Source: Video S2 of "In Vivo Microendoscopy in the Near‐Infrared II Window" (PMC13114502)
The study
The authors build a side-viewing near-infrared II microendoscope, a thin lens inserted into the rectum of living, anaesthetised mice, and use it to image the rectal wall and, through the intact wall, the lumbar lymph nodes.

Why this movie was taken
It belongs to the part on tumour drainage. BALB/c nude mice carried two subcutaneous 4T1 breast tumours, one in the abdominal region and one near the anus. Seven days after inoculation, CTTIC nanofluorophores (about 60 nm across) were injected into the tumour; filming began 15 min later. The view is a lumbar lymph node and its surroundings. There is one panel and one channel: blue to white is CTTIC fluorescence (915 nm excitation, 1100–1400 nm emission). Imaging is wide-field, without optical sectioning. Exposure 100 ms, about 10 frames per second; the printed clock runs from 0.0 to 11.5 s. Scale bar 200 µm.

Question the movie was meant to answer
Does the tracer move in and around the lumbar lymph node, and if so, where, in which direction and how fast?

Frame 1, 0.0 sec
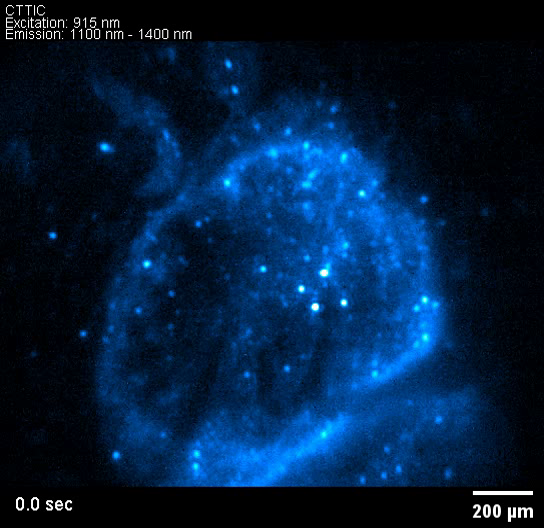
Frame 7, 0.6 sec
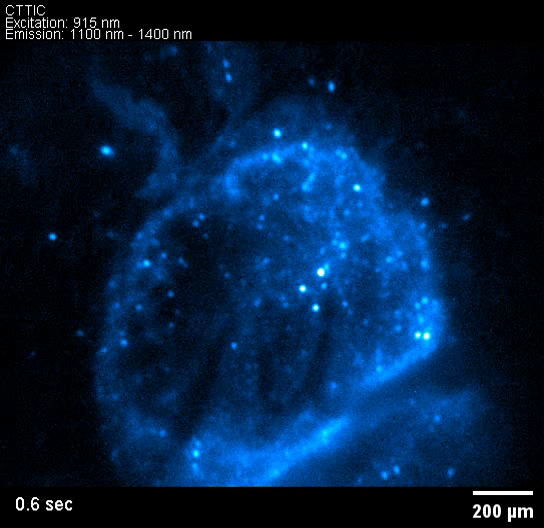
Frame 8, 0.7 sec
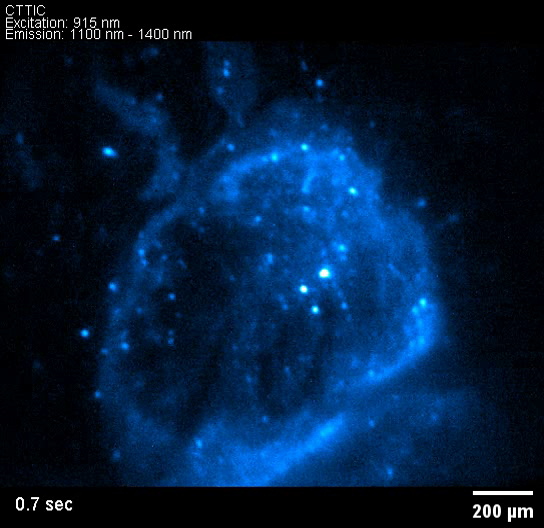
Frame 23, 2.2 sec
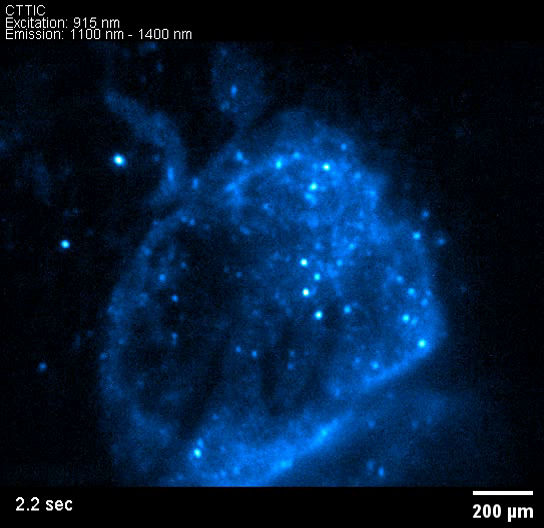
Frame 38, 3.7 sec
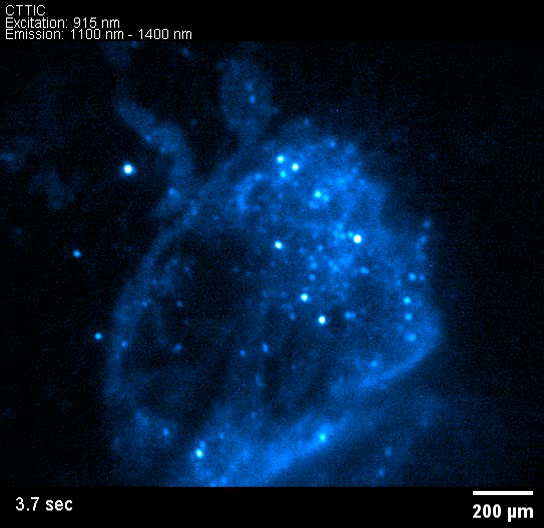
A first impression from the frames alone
Lymph export is busiest while the node is being slowly squeezed and eases when the deformation stops, suggesting a passive squeeze pump. Seen: the bright extranodal punctum beside the outer strand, usable as a tissue landmark, drifts smoothly toward the node by roughly 200 µm between 0 and about 7 s, then nearly stops. Over the same period the upper pole descends, the flanks draw in, puncta stream poleward and the strand bursts occur. At about 7.8–9.3 s, just after the landmark plateaus, flow in the speckled half and bulb eases. Established: external compression and tissue movement help propel lymph. Inference: expelling a small part of the node's fluid could supply much of the outflow, so part of the measured speed may be a squeeze transient from gut, breathing or the inserted lens and not steady tumour drainage. The notes record deformation and easing separately but not their coincidence. It is one episode only, and strand passage at 9.3–10.3 s does not fit neatly.

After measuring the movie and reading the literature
Lymph flow slows after a node stops narrowing
In one 11.5-second film of one lymph node in a tumour-bearing mouse, tracer particles moved faster while the node was being narrowed and slowed after the narrowing stopped, but the film cannot show that the squeezing drove the flow, and a second film did not repeat the pattern.

The first reader saw lymph leave this tumour-draining lumbar node fastest while the node was being squeezed, and easing afterwards. That before-and-after pattern is present in the pixels, in one episode of one node. It did not repeat in the one comparable movie, and the test of cause, stepwise pressure with breathing logged, cannot be run on these files.

Over the first 7 s a perinodal landmark moves about 235 µm towards the node. Node width falls by about a quarter, then holds. Puncta were tracked (430 tracks, against 19 in shuffled frames) and tissue motion fitted outside the stream was subtracted. Mean stream speed climbs from 28 to 80 µm/s at 6 s and drops to 30 µm/s at 8.8 s. At the outlet bulb, 9 of 17 tracks starting before 7.6 s exit at 60 µm/s or faster, against 0 of 7 later.

Speed correlates with narrowing rate at r about 0.6 on two measures, but shift tests are marginal, 0.04 to 0.13. The value of 0.91 within 0-7 s may be a shared upward trend; afterwards it is 0.26. The best lag differs between measures, and the left rim, unrelated at zero lag, also correlates on the edge measure once a lag is allowed.

Several results go against a simple pump. The fastest bulb exits come at 3-4 s, before narrowing is quickest. Stream flow partly recovers at 9.6-10.4 s with little squeezing, while the bulb stays slow. In Video S3 the zero-lag sign is opposite, though its node narrows by only 6-7%.

Artefacts are only partly excluded. Imposed blur and dimming did not reproduce the stream's slowing. The film was stabilised; the moving hot spots do not test horizontal scaling, but narrowing differs between rows (28, 16, 13%), which uniform scaling cannot give. A 1.68 Hz rhythm, probably breathing, appears just as narrowing ends, a confounder the first reader did not report. Wide-field imaging cannot separate volume loss from rolling.

The paper gives 120 ± 40 µm/s and does not relate flow to node shape in the passages, Figure 4 or supplement text read. Compression moving lymph in vessels is known (PMC7763507); a node flow model assumes a rigid matrix (PMC11554713). What may be new is comparing particle speed with the node's own narrowing.

My judgement: squeezing is the leading account at about 40%, not established.

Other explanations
(a) Shared driver, about 25%: lymphatic contraction or changed inflow or outlet resistance alters flow while tissue motion coincides. For: stream recovers while bulb stays slow; fastest bulb exits precede the fastest narrowing. Against: stream speed and narrowing rise and fall in the same order.

(b) Roll or depth-dependent tissue motion read as flow, about 15%. For: wide-field view; tissue motion inside the stream is extrapolated from outside; previously still puncta shift poleward at 6-7 s and p25 reaches 29 µm/s. Against: p10 stays near zero, and bulb puncta cross an outlet at up to 198 µm/s.

(c) Change of motion regime, about 12%: a 1.68 Hz sharpness rhythm, probably breathing (inferred), appears from frame 69, when narrowing ends. It could change flow. Against: it does not explain the earlier rise.

(d) Processing artefact, about 8%: the film was stabilised (SIFT in Methods; camera hot spots jump up to about 10 px per frame). The secure hot-spot pair spans only frames 71-74 and lies vertically, so it does not test horizontal scaling or the earlier narrowing. A better argument is that narrowing differs by row (28, 16, 13%), which uniform scaling cannot give; part of it could still be processing. Blur or dimming as the cause of slowing is opposed for the stream by a check.

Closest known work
PMC7763507 (opened in passages), nearest: review of extrinsic lymph propulsion by muscle, respiration, heart and external compression. Same principle. Differs: passages read concern vessels. Left as possibly new: particle speed inside and leaving a lymph node compared with that node's narrowing over time, in one episode.

PMC13114502 (source, opened in passages and Fig. 4): same movie, average speed only, no deformation analysis.

PMC11554713 (opened in passages): lymph-node flow model, steady and with a rigid matrix; a deformable matrix is named as future work.

Not opened, abstracts only: PMC9626437 (flow model of a spherical node), PMC13111494 (nanoparticles tracked in mouse inguinal nodes), PMC4932526 (Doppler OCT of lymph velocity).

Nine searches found no paper comparing node strain with particle speed; they cover titles and abstracts of open papers only.

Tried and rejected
First landmark track failed from a wrong start position, redone. Fixed-threshold node area was confounded by falling brightness (about 110 to 68) and replaced by half-maximum edges; one row at frame 73 is a clear edge error. Background phase correlation and optical flow were too noisy for strain. The first affine fit was pulled by the stream at 6-7 s; the stream was then excluded. Camera fixed pattern was too weak to recover raw motion before frame 70. A hot-spot pair matched to frame 81 is withdrawn: one member is too faint to identify. The S3 affine fit spanned two nodes and was replaced by widths.

